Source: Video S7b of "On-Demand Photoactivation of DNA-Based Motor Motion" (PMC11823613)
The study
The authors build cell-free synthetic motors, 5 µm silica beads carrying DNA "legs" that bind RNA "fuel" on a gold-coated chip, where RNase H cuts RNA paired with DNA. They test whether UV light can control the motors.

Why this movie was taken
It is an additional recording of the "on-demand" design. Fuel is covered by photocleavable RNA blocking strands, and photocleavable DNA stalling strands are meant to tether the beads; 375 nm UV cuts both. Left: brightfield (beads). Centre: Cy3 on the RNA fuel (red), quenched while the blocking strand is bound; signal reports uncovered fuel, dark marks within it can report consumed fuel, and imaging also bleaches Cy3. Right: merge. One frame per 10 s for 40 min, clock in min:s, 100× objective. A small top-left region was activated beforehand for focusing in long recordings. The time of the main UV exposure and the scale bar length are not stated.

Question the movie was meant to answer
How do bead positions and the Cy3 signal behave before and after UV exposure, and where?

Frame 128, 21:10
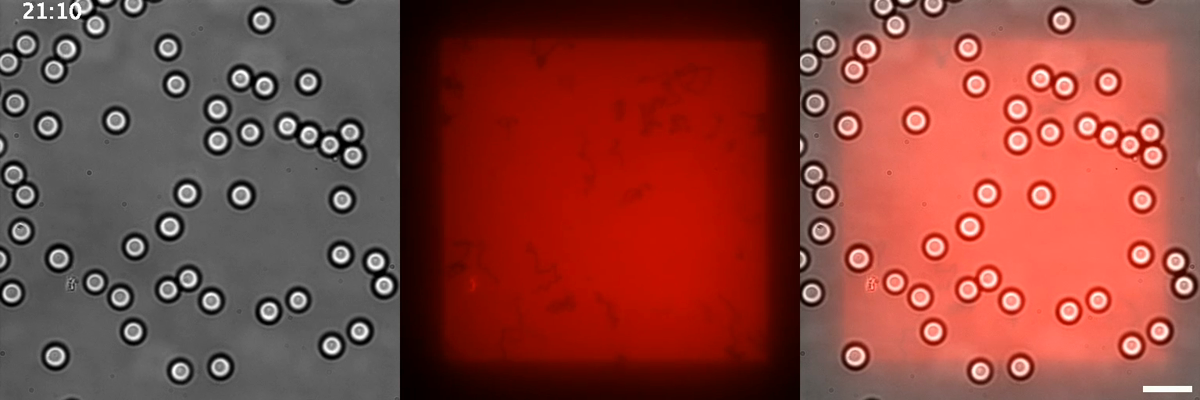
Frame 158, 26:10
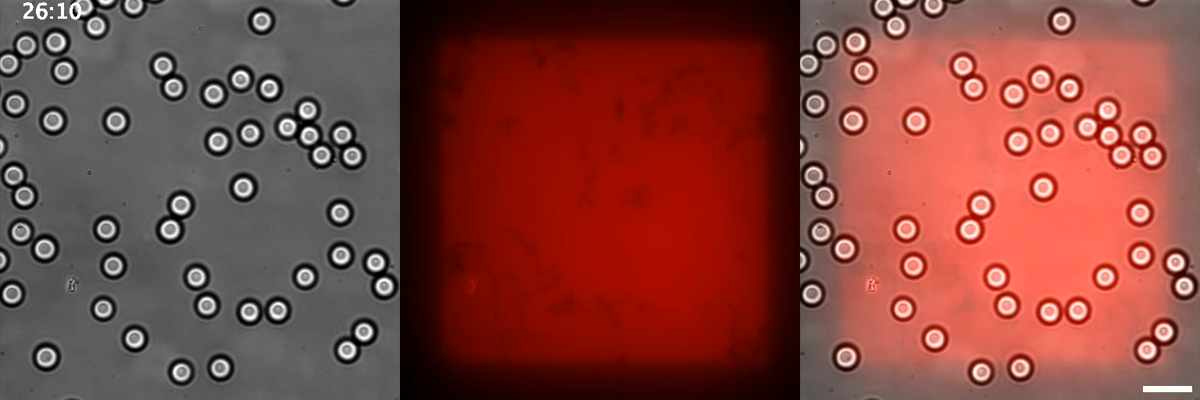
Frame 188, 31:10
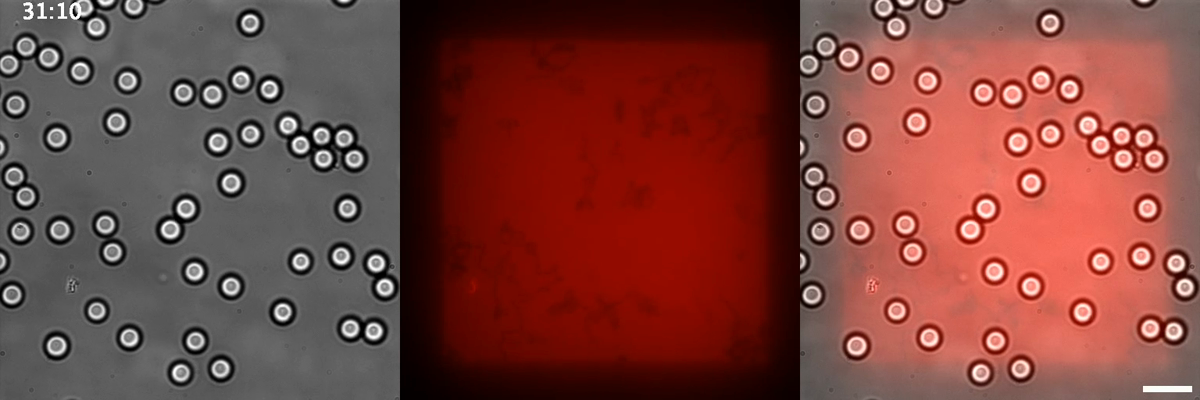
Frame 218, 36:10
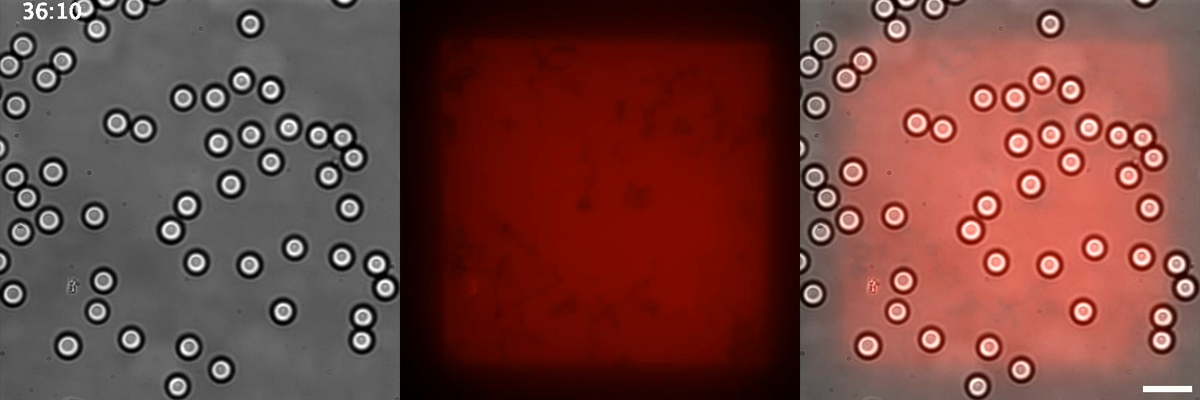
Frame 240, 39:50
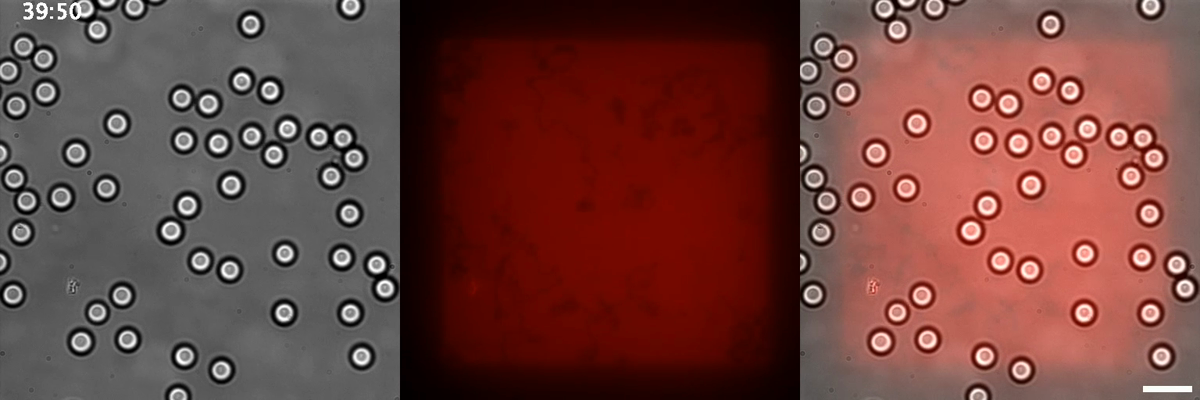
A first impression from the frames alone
A jammed motor's Cy3 mark keeps deepening: it seems to go on cutting fuel without travelling. From about 25:00 this bead stays within a fraction of a diameter, touching the motionless bead. The end of its trail changes from a faint fork (frames 158-164) to a compact spot (frames 185-205) that is among the darkest marks in the field and lies under the bead. The earlier notes treat stalls mainly as depletion, sticking or failed legs. Here translocation and fuel cutting appear to separate: RNase H probably keeps working through legs that sweep a small area while a neighbour blocks progress. Shadowing is a weak explanation, because beads darkened Cy3 by at most about one percent at onset and the motionless neighbour has no comparable mark.

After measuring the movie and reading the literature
Dark spot grows while bead moves, then stops
A synthetic motor's dark fuel mark deepened while the bead kept re-rolling over one small patch at its usual speed, and showed no measurable further deepening once the bead came nearly to rest.

The first reader saw a motor rest against a motionless bead and thought its fuel mark went on darkening, so that cutting had separated from travel. The darkening is real; the separation is not shown. No enzyme-free or washed-out recording was measured, so what finally stopped the bead is untested.

I tracked the beads, removed drift and measured Cy3 at a fixed place relative to unvisited fuel. The mark falls from 0.97 near frame 146 to 0.80 near frame 196. Three of three pieces of the bead's abandoned trail stay flat, and the motionless neighbour has no mark, so bleaching and shadow do not explain it.

In those frames the bead was not stalled. Its step was 1.8-1.95 px per 10 s, as while travelling (1.85), and it covered about 19 µm folded into a patch a few µm wide. It touched the neighbour in 12 of 50 frames. From about frame 200 it slowed to rest about 0.9 µm clear, with contact in 0 of 40 frames, and the mark stopped deepening: -0.00014 ± 0.00013 per frame against -0.0047 earlier. The reader's own refutation test, a flat ratio after stopping, is met.

The field mostly agrees. Loss rises with step in all three movies measured (rho 0.87, 0.77, 0.85), though within beads in the main movie it is positive in 16 of 18 and above 0.5 in only 8. A motor without a touching neighbour also reworked a patch and locked. The mark's mean depth is close to that expected from moving visits, slightly high in the top bin. Over three movies, contact does not predict confinement: 58 of 188 windows with contact, 30 of 89 without. It may still have bounded this one patch.

Some results lean the other way. Eight of 38 still windows, from 5 of 11 once-active beads, exceed the empty-surface limit, more often than abandoned marks do (21% against 7%). Yet 0 of 6 arrested motors accumulate more than 0.006 of extra loss. Cutting of about 0.3% per 20 frames, or inside the 300 nm footprint alone, is below what this movie can settle.

Re-rolling as the cause of the deepening: 0.88. The source paper already reports motors rolling back over tracks, stalling in fuel minima and deepening Cy3 loss there. Its Figs S3 and S7 show darker knots within tracks, and Fig. 5b plots a tight knot for what appears to be this bead. Rolosense reports no Cy3 tracks under virus-stalled motors. What remains is a measurement, not a new phenomenon.

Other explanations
1. Halted, jammed motor keeps cutting (first reader). For: the faint excess of still windows (8 of 38 against 14 of 200 expected from abandoned marks); a spot this size could hide cutting inside the 300 nm footprint, which if emptied from full would lower the disc by only about 0.02. Against: normal step during the deepening, 0 of 40 contact frames afterwards, flat depth, 0 of 6 arrested motors deepening by more than 0.006. As the cause of this mark's deepening: 0.04.
2. Neighbour confines the bead, which rolls normally inside the space left. For: 12 of 50 contact frames, minimum distance equal to contact, main movie alone 20/50 confined with contact against 5/22 without (p 0.19). Against: three movies pooled, 58/188 against 30/89 (odds ratio 0.88, p 0.68); flat lower edge does not follow the exclusion arc, though compression limits that. About 0.3 as a contributor here; compatible with the best explanation.
3. Bead shadow or quenching: neighbour unmarked, marks remain after departure, spot 3-4 px off the bead centre. 0.02.
4. Bleaching or display offset: 3 of 3 abandoned pieces flat. 0.02.
5. Re-quenching by released blocking strand (Supplementary Note 1): expected area-wide and divided out by the ring; not tested directly. 0.01.

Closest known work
Nearest: PMC11823613 (source, opened): re-rolling gives greater Cy3 depletion and motors stall in fuel minima. Same mechanism. What is left as new: only a time-resolved measurement that loss ends with motion, in one bead plus a field-wide correlation.
PMC11273449 (Rolosense, opened at passages): DNA motors stalled by virus show no Cy3 depletion tracks. Same link of rolling to visible depletion; stall by virus bridging.
PMC10891099 (Lawnmower, opened at passages): immotile dwells coincide with previously visited regions. Different, protein motor.
PMC9228586 (polyvalent hub model, opened at passages): a stalled hub 'continues to burn substrate' through rebinding. Nearest to the first reader's claim; simulation with replenished substrate.

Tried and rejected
A check printed nothing and was rerun. Rejected: panel drift, bleaching or offset inflation, shadow. Inconclusive: exclusion-arc shape of the spot edge. Null: neighbour contact as a predictor of confinement. Still windows with losses: S3 2 of 16 windows (9 beads), both with a bead near contact; S7a 2 of 10 (5 beads); main 8 of 38 (11 beads), 4 of them isolated. In a check some low-step S3 windows lost more, but several of those beads moved 2-5 px rms. Searches for jammed or colliding DNA motors returned nothing closer.

